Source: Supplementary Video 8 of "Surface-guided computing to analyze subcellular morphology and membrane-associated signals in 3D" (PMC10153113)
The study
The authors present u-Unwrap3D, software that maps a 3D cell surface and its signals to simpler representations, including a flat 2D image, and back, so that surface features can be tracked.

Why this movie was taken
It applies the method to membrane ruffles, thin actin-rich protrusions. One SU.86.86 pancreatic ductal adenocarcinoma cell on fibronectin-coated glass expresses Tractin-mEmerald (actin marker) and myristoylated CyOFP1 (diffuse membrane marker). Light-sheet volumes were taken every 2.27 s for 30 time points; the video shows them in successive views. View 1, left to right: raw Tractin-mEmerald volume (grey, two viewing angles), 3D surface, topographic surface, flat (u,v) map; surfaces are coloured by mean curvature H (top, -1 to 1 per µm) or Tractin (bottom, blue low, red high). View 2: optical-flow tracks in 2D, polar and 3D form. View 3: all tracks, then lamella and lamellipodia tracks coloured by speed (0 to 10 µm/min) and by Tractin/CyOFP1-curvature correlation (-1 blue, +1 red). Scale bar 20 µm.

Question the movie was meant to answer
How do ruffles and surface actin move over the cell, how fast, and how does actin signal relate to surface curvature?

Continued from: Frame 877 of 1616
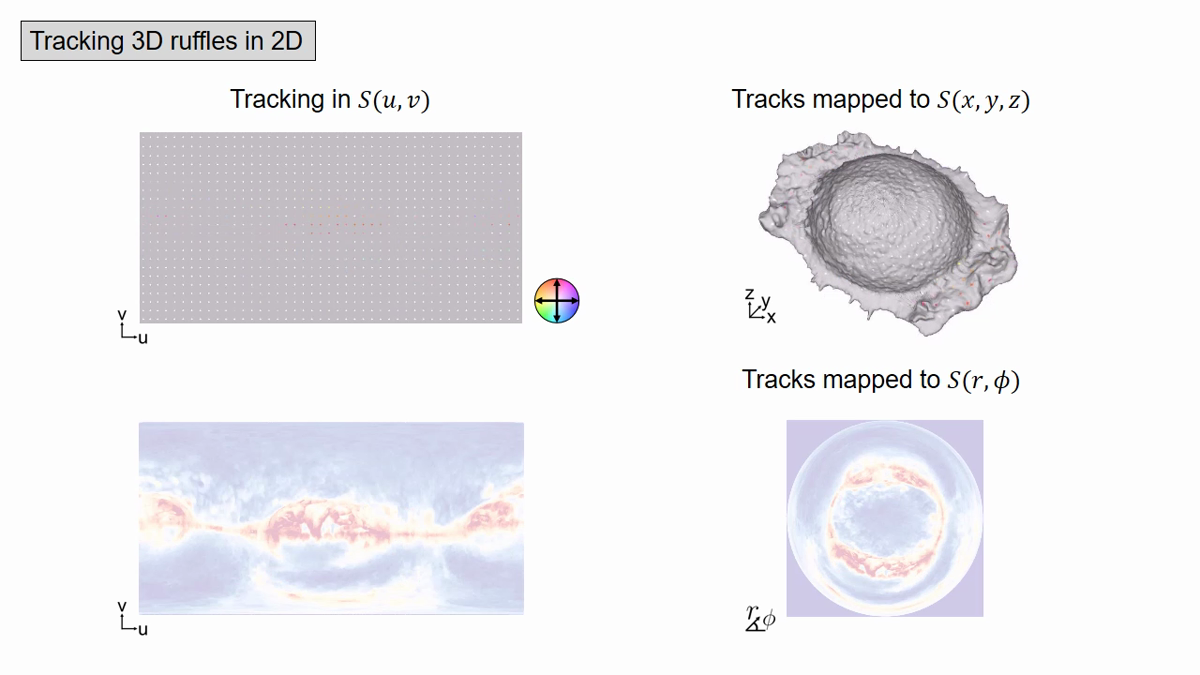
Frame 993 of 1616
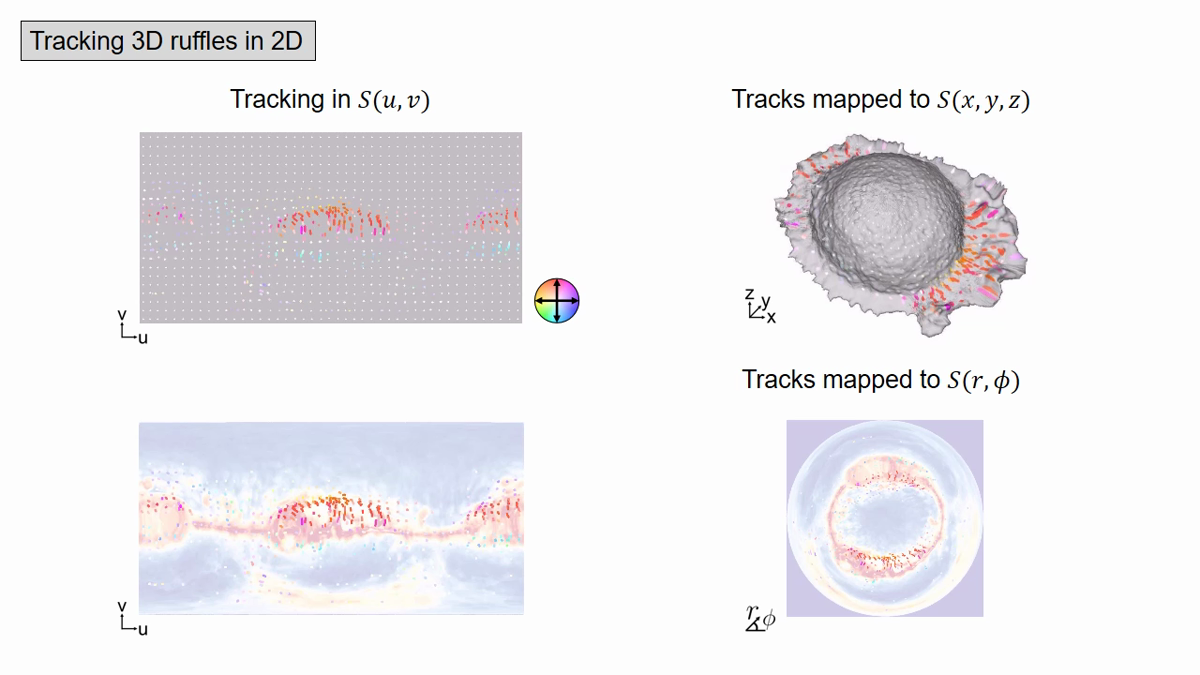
The cell moves surface material away from its rim on both faces of the skirt, though unequally. This is another replay of the same minute, ending again with lobes and a finger. On the upper face of the larger ruffle, inward tracks appear first, lengthen while the sheet is broad, and shorten as it breaks up. On the underside, just inside the rim below both ruffling patches, a few short tracks can be seen by about 14 s and are as numerous by about 20 s as they ever become. They point the opposite way on the flat map, which is also inward from the edge.

Opposed motion on the two faces, established over the same first 20 s or so, fits an actin source at the rim, with material moving inward from there. The lower face is probably slowed by integrin adhesions to fibronectin, as in other spread cells where actin flow slows within seconds of new adhesions forming (PMC2535565). However, the underside tracks are few and faint, and the rim's zone widens on the map as the skirt reshapes, which could itself push points apart, so they remain weak evidence for actin flow. The dome stays nearly still throughout, arguing against whole-cell drift as the cause.

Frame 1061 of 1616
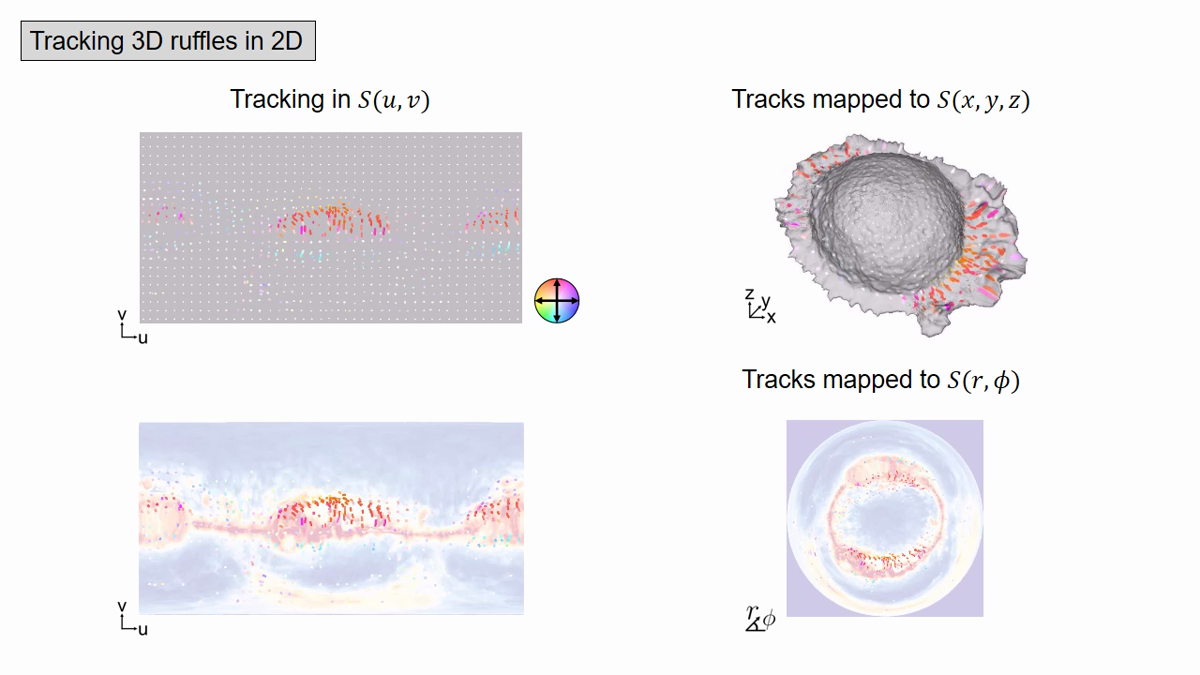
The cell shows no visible change here: the lobed ruffle, the finger and every track match the previous view. This is probably the last recorded time point still on display, so it says nothing about whether flow stops after about a minute.

The held pattern does separate having actin from moving it. The flat map appears to show Tractin, and on it a narrow, Tractin-rich rim runs along the quiet flanks and joins the two ruffling patches, yet almost no tracks leave it. Inward motion is dense only where the skirt is broad and folded. The flank rim is probably a stable or slowly turning-over actin edge, while the patches combine assembly with rearward transport, perhaps because Rac and Arp2/3 activity is concentrated there. However, a uniform rim gives optical flow little texture to follow, and a narrow one holds few seeded points, so slow flow there could be missed.

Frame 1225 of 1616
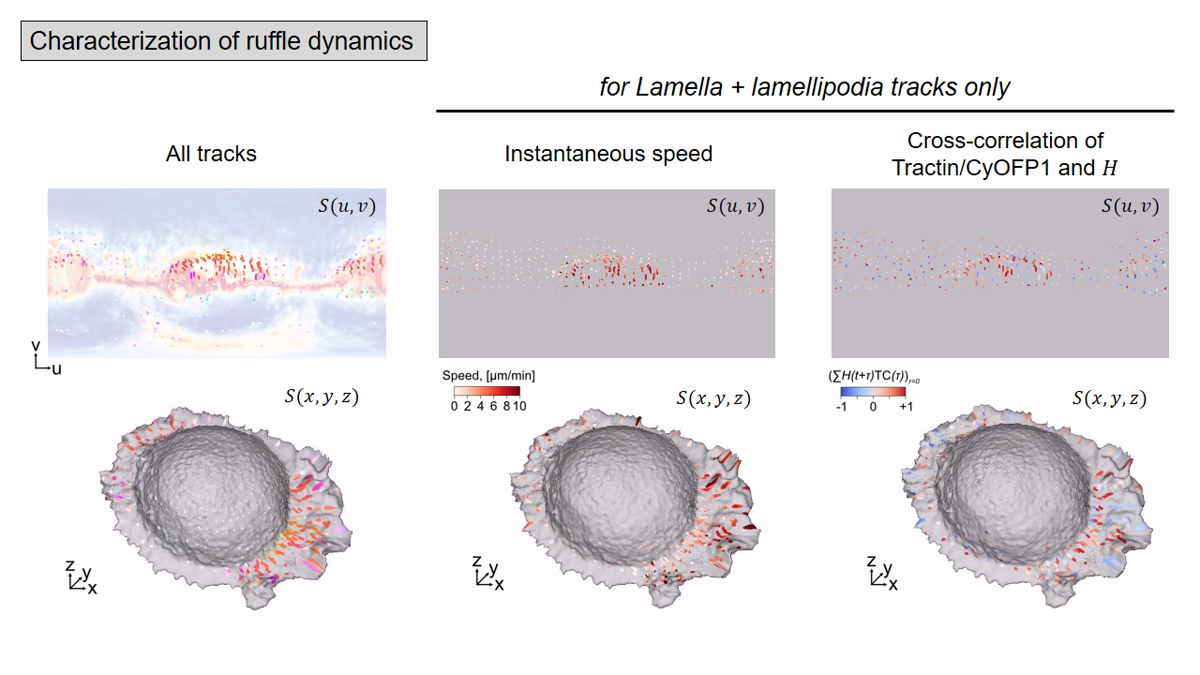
The cell carries surface actin inward with its ridges, fastest in the outer part of the larger ruffle. In this replay of the same minute, now scored by speed and correlation, a third to a half of the outer tracks there run close to 10 µm/min while the sheet is broad. Tracks nearer the dome are already slower, around 3 µm/min, and fall to about 1.5 by the end, supporting the suspected slowing, yet some on the outer lobes stay fast. Movement is slower in the smaller patch, mostly 1 to 3 µm/min, and about 1 along most of the flank rim.

Each track carries a single correlation score that does not change as the sequence plays, so the map shows where coupling occurs, not when. In the larger ruffle about twice as many tracks score positive as negative, the longest are mostly positive, and about a third are near zero. If positive H is convex, actin there tends to rise as the surface bends outward, as expected if branched filaments build or support the ridge. Dividing by the membrane marker makes extra folded membrane a less likely cause. The smaller patch is mixed, and the nearly still flanks show a similar mix, so the coupling is only a modest excess over background. Pale negative tracks on the outer lobes suggest that edges can bend without gaining actin, perhaps during retraction. Zero-lag correlation cannot show whether actin or bending comes first, and the speeds may be those of travelling folds rather than filaments.

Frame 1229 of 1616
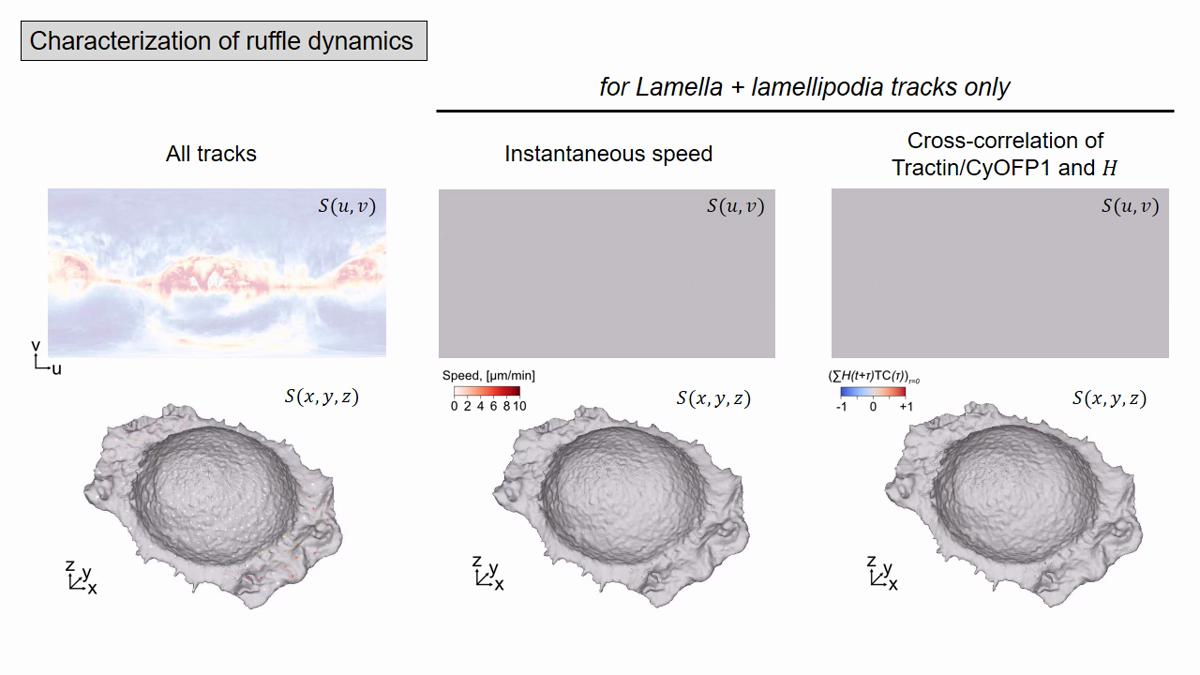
The cell has not stopped flowing; the recording has restarted near time zero, where the tracks are too short to score, so the blank speed and correlation maps are not zeros. The few displacements already visible lie mainly in the larger ruffle, with some in the smaller patch, so both are active from the outset.

Set against the final state, the starting shape refines the net result. Over the minute the skirt recedes several percent of a cell width at the smaller patch and gains a similar amount on the shoulder beside the larger ruffle, while the dome holds its place. This probably reflects protrusion winning on one side and retraction on the other, perhaps an early polarity bias, but it is not migration.

Tractin in the larger ruffle again starts as a network of strands around actin-poor pockets. Strands along folds would fit the positive actin–curvature correlation, although curvature is not shown here to confirm the match.

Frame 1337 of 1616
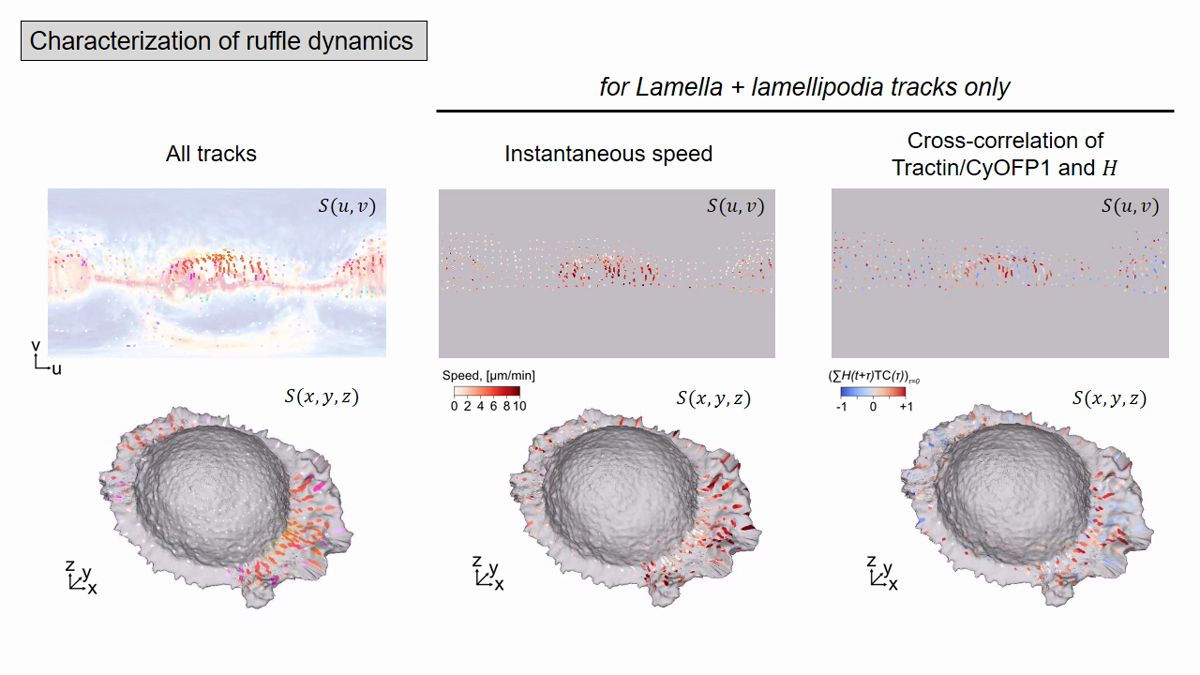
The cell's larger ruffle flows fast at its outer part and slowly at the foot of the dome, a gradient that is present early and sharpens with time. In this replay, while the sheet is broad, long fast tracks run inward from the rim in two bundles, with many near the top of the speed scale, but those nearest the dome move at only about 3 µm/min. As the sheet breaks into lobes the dome-side tracks fall to about 1.5 µm/min, while the outer lobes keep speeds around 4 to 5 with some near the maximum. In other spread cells, fast lamellipodial flow gives way to a slower, myosin-rich lamella, with reported ranges of 0.5–7 and 0.05–2.5 µm/min and the boundary set by new adhesions (PMC2535565). Something similar probably brakes the folds here. Fast tracks near the finger may instead follow membrane retracting beside it.

Actin–curvature coupling is patchier. Positive tracks outnumber negative ones in the larger ruffle, and paler negative ones lie among positive ones on the outer lobes; the smaller patch is mixed. Part of the inner correlation could arise because folds flatten into the concave foot of the dome as they lose Tractin, so it need not mean that actin bends the membrane. The dome stays still through most of the replay.

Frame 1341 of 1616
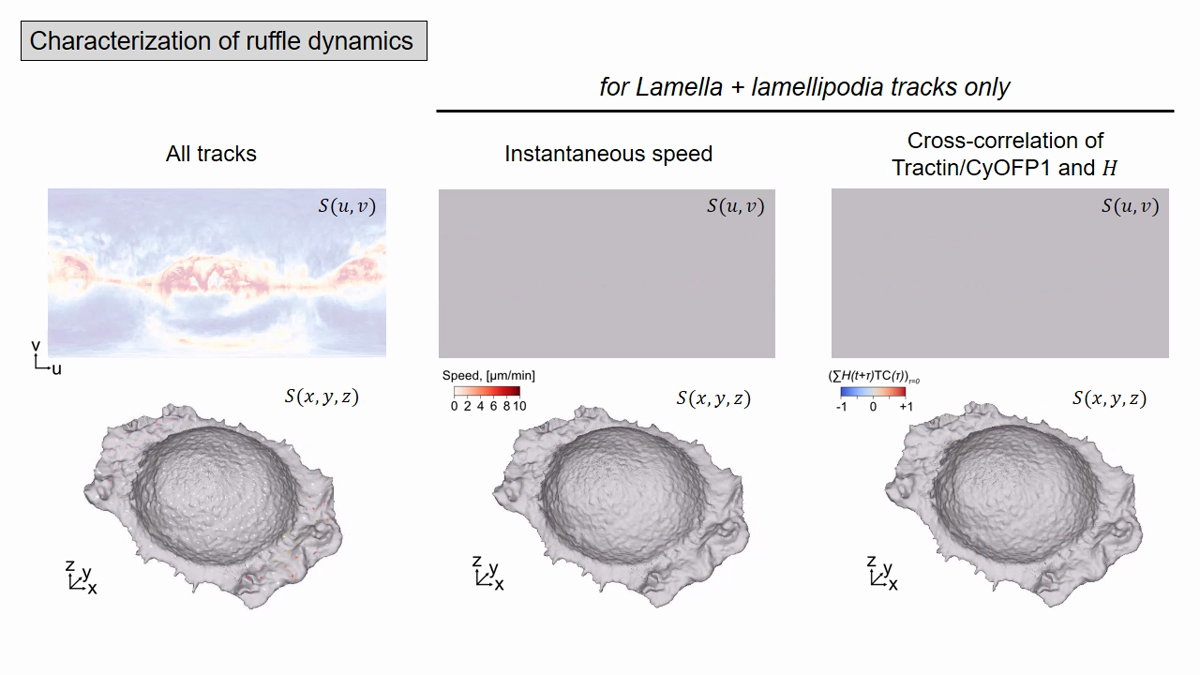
The cell has not lost its flow. The recording has restarted near time zero, where tracks are too short to score, so the larger ruffle is again a crumpled sheet with only tiny first displacements.

Comparing the two ends helps explain the finger. Its tip reaches about as far as the starting sheet's corner, to within about 1 µm, while the margin beside it ends about 2 to 3 µm further in and the neighbouring lobe ends about 3 µm beyond the starting edge. This favours retraction around a corner that held its place, probably through adhesion or continued assembly, over net outgrowth of the finger.

Tractin also ends in a different pattern. It begins as strands around actin-poor pockets, with a thin, faint rim along the flanks, and ends with a more continuous rim joining both patches. The rim gains strength mainly on the flank next to the finger, and does so in one step near 34 s together with most of the skirt and the band under the cell body, while the other flank ends about as bright as it began. This is therefore poor evidence that F-actin shifted from folds to the edge; the loss of strands within the ruffle is the sounder change.

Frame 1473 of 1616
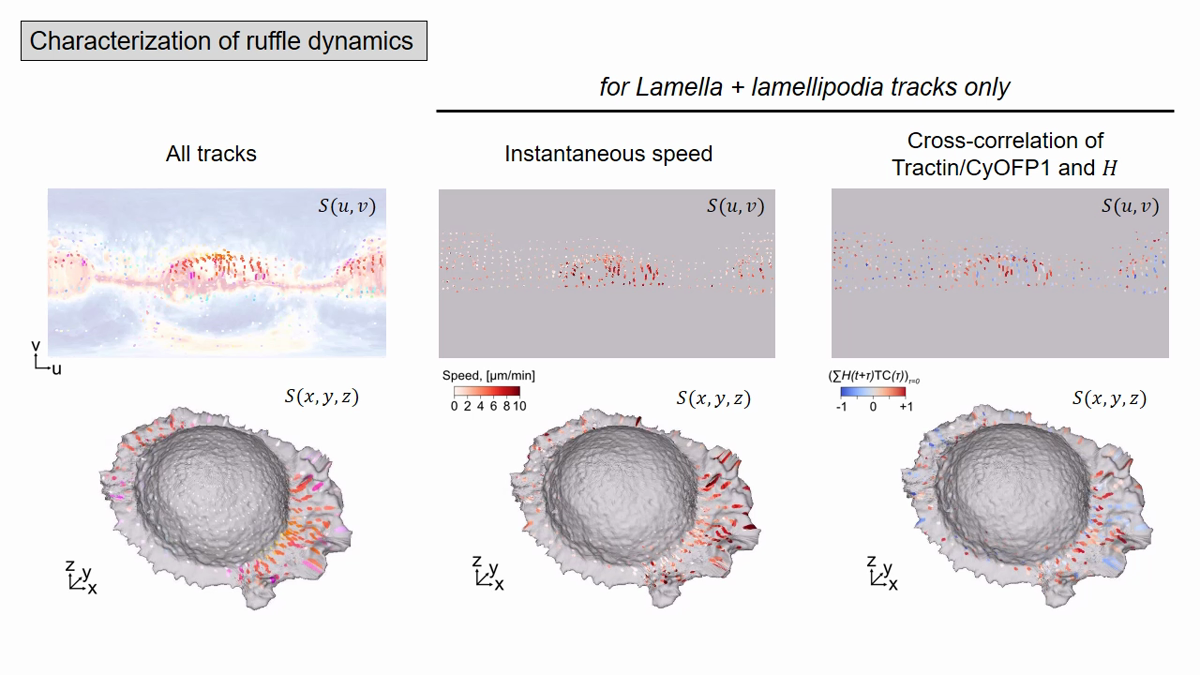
The cell sustains inward ruffle flow through this replay of the same minute, but its speed does not decline smoothly. In the outer part of the larger ruffle, 30 to 50% of tracks are near the top of the speed scale while the sheet is broad, only about 15% from roughly 33 to 47 s, and about 30% again as lobes form. Near the dome, by contrast, speeds sink to about 1.5 µm/min. The slowing is therefore real mainly on the dome side, while the outer edge pauses and resumes. Actomyosin pulling in pulses, or adhesions gripping and slipping, could produce such a swing.

One episode should not be read biologically. Around the time most of the skirt brightens, at about 32 and 36 s, tracks on the flanks and foot of the dome, which otherwise hardly move, briefly score as fast. The whole surface is probably being displaced by the intensity change or by registration between volumes. The outer ruffle's slow spell begins at the same moment, so part of it may share that cause, although it outlasts the step.

Flow direction is steadier than speed: most tracks keep pointing to the dome, while some on the outer lobes and by the finger run obliquely, perhaps as separating lobes shear. The correlation colours also persist, but each track has one fixed score, so their constancy cannot tell a lasting regional difference from a passing state.

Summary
This cell confines rapid remodelling to its skirt while the dome holds its shape and place to within about 1 µm. The whole movie replays one 66 s recording in successive views. At 0 s, Tractin marks two ruffling patches at opposite ends of the skirt, the larger one crumpled into tall ridges. By about 20 s the smaller patch has lost its Tractin hot spot, and its margin recedes throughout, by about 3 µm in 66 s. The larger ruffle flattens, with F-actin focused at one corner, while a thin sheet advances 3 to 6 µm beside it from about 11 s. A notch next to the corner opens from about 20 s and is 4 µm deep by 34 s; the corner stays put and narrows into a finger, the neighbouring lobe falls back after about 50 s, and a new lobe grows on the shoulder. Tractin rises over the skirt and the underside in one step at 32–34 s, which is probably an intensity fluctuation rather than assembly.

Tracks run from rim to dome and stop at the dome's foot. Probably Arp2/3-driven assembly at the rim feeds this flow, myosin or membrane tension pulls it back, and adhesions brake it. None of these was labelled or perturbed. Where assembly keeps pace, the edge holds or advances; elsewhere it withdraws.

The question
The movie answers partly. Direction is clear: ruffles move inward in both patches, most densely in the larger, while the dome is nearly still (frames 757, 873). In the outer part of the larger ruffle typical speeds are 4 to 8 µm/min, with many tracks near 10; near the dome they are about 3, falling to 1.5; the smaller patch runs at 1 to 3 and the flank rim at about 1 (1225, 1337, 1473). The outer flow has a slow spell at about 33–47 s, partly overlapping the intensity step. Each track has one Tractin/CyOFP1–curvature score. In the larger ruffle positive tracks outnumber negative about two to one, so actin tends to rise as the surface bends outward, if positive H is convex, but a third score near zero, and the smaller patch and nearly still flanks are mixed too, at about 1.5 to one. Optical flow cannot separate filament transport from travelling folds, zero-lag correlation gives no causal order, and this is one cell.

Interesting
1. The finger forms where a Tractin-rich corner holds its place, within about 1 µm, while the margins beside it recede by 2 to 3 µm (frames 345, 421). Adhesion or sustained assembly could anchor it. The retraction is fairly certain, the anchor a guess. Image paxillin with Tractin, then inhibit Arp2/3 with CK-666.

2. Both patches flow inward, yet only the smaller one's margin clearly recedes; the larger one's mostly holds or advances, by nearly 4 µm on its shoulder (frames 1, 421, 877). Assembly may balance flow on one side only, an early polarity bias. The edge difference is fairly certain, the cause is not. Combine actin speckles with a Rac biosensor, and record longer for migration.

3. A Tractin band on the underside, near the ventral centre and on the larger ruffle's side, keeps its position while the folds remodel, although its brightness dims and recovers with most of the skirt (frames 1, 421). It may be a stable adherent network or stress fibres. Its fixed position is fairly certain, its identity is not. Image paxillin and myosin II by TIRF, measure actin FRAP, and test blebbistatin.

